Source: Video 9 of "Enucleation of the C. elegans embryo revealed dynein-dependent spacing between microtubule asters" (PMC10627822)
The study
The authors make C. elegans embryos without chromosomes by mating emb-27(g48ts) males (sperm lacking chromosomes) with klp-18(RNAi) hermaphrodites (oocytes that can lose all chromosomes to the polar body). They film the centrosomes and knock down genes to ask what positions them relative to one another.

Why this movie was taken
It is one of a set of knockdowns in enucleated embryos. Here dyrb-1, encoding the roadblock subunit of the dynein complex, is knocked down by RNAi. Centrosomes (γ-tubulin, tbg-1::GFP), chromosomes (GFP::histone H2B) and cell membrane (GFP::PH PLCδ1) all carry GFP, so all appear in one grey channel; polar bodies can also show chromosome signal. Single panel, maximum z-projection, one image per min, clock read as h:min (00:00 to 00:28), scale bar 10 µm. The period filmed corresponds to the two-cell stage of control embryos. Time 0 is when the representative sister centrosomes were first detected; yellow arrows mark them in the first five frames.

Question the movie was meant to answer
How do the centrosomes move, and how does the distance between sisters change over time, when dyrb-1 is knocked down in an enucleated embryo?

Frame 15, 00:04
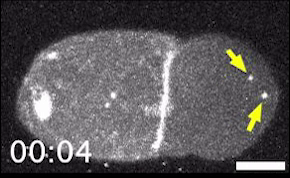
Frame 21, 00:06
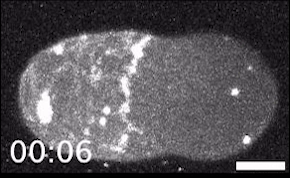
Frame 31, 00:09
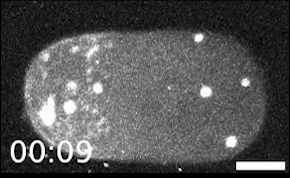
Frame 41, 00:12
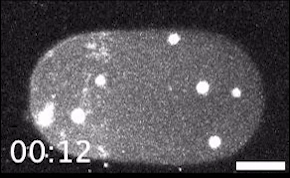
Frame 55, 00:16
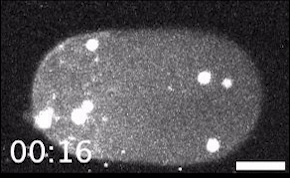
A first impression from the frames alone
Membrane remnants retreat to a sharp anterior PH domain that stays in place for minutes, resembling a repeated polarization. Seen: the partition does not simply dissolve in place. It sweeps anteriorly at roughly 4–5 µm/min and stops about a third of the way along the embryo by 00:08. There it leaves a PH-rich, patchy anterior surface with a fairly straight edge that fades only by about 00:15–00:17, while the posterior surface stays smooth. Established: in zygotes, centrosomes near the posterior cortex help trigger anterior-directed cortical flow at a few µm/min, and PH-PLCδ1-rich cortical structures are enriched anteriorly during polarization. Inference: the posterior centrosomes may have driven a new establishment-like flow that swept membrane and PIP2-rich structures forward, so the event may be polarity-driven and not only a failed furrow. Simple membrane retraction remains possible.

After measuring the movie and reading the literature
Front-end membrane patchwork after a failed division
In one filmed worm embryo without chromosomes, the collapsing membrane between the two would-be cells sweeps towards the front at about 5 µm per minute and leaves a sharply bounded, rough-textured front third for about ten minutes, resembling the front domain of a normal one-cell embryo; the cause is untested.

The cause of this event is not tested here: no movie labels myosin or PAR proteins, and one image a minute is slow for cortical flow. The event itself is real.

When this chromosome-free embryo tries to divide it raises a partition and then loses it. The partition does not dissolve in place. Its texture edge stays at two-thirds of embryo length until minute 3, moves forward at 5-6 µm/min between minutes 5 and 7, slows, and stops near 36% at minute 8, where it remains until about minute 17. The front is straight to 0.7-1.6 µm.

The bright patches are not only pieces of partition. They appear across the anterior surface at minutes 4-5, while the partition stands (0.2% to 3.5% of area away from it). The control zygote shows similar patches while polarizing. Published work identifies such patches as filopodia, timed by the cell cycle and biased forward by contractility and PAR polarity (PMC6679585). They are a plausible but indirect sign of anterior-type cortex.

It repeats only partly. Of four enucleated embryos with membrane signal, a visible line sweeps in one. The texture edge clearly retreats in two of three that had a partition: this one and the embryo without knockdown (68% to 35% of length), so dyrb-1 loss is not required. The third shows a weak drift without a sharp stop. The dynein heavy-chain embryo already has a lasting domain and shows no partition, making three of four with the domain.

I favour a re-opened furrow joining two unequal cortices, followed by anterior-directed flow, at about 45%. The inequality precedes the sweep. Several measurements speak against it. Patch density stayed constant while area halved and total signal fell, so patches were not compacted. Patch motion clearly favoured compression in one of four intervals. The weakly sweeping embryo is similarly unequal in intensity. Passive recoil therefore stays live.

So does the first reader's idea. The nearest posterior centrosome was 1.4-1.6 µm from the outline in both retreating embryos and 5-6 µm in the other. That is a post hoc comparison of three embryos, and in one of them the centrosome was close for 3-4 minutes before anything moved.

The paper pictures the frames in Fig 3A and plots only centrosome distance in Fig 3B and S6. The nearest result I opened is a preprint in which undivided embryos clear PAR-6 from the posterior in the second cycle (PMC12632793). What is left as new is the measured sweep and the membrane-patch domain in enucleated embryos. Imaging myosin and PAR-6 every few seconds, with ablation of posterior centrosomes, would decide the cause.

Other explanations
(1) Fresh polarization by posterior centrosomes, about 28%. For: nearest centrosome is 1.4-1.6 µm from the posterior outline in the 2 embryos with a clear retreat and 5-6 µm in the one without; V7, with arrowed and clustered centrosomes at the posterior, keeps a sharp domain. Against: post hoc, 3 embryos, projected distances, V2 label weak; V4 centrosomes are close 3-4 min before the edge moves; asymmetry precedes the sweep. (2) Passive furrow regression, membrane recoil or retrieval without polarity flow, about 22%. For: it starts as the notch is lost; patch number and signal fall with area. Against: travel of about 14 µm beyond the notch to a stable edge; patches arise before and away from the line. (3) Only partition debris, about 3%: patches rise before the line moves; V7 has a domain with no visible partition. (4) Focus, drift, bleaching or display artefact, about 2%: z-projection, nearly fixed left outline, posterior texture roughly unchanged, partial repeat in V4.

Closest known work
Nearest opened: PMC12632793 (2025 preprint). In undivided nmy-2(ts) or cyk-1(RNAi) embryos PAR-6 invades the posterior after anaphase and is cleared as the second cycle re-enters mitosis. Same: second-cycle re-sharpening of an anterior domain in an undivided embryo. Differs: PAR proteins, embryos not enucleated, myosin or formin impaired, no PH sweep in the passages read. PMC6679585 (opened): anterior PH-PLCd1 patches in zygotes are filopodia, cell-cycle timed, asymmetry dependent on contractility and PARs; same kind of structure, normal first cycle. PMC9799973 (opened): centrosome/AIR-1 and flow-driven ECT-2 asymmetry, displacement repeating in later cycles; no PH sweep. PMC6417861 (abstract only): centrosome-guided anterior flow in zygotes. PMC10627822: source. LEFT AS NEW: a measured forward sweep of a failed partition (1 embryo) and a PH-patch domain in the second cycle of 3 of 4 enucleated embryos.

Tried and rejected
Steepest-gradient edge misled by centrosomes at min 8-9, replaced by texture change-point. Row-band edge failed after min 10. Conservation test did not support compaction. Warp test clear in only 1 of 4 sweep intervals. dyrb-1 specificity rejected (V4). Debris-only reading rejected by timing. V2 re-measured in full with the V9 code run alongside as positive control: weak drift, no sharp stop. Change-point gave meaningless values in V4 before min 7 (polar body at px about 70) and at V7 min 0 and 15 (centrosomes).

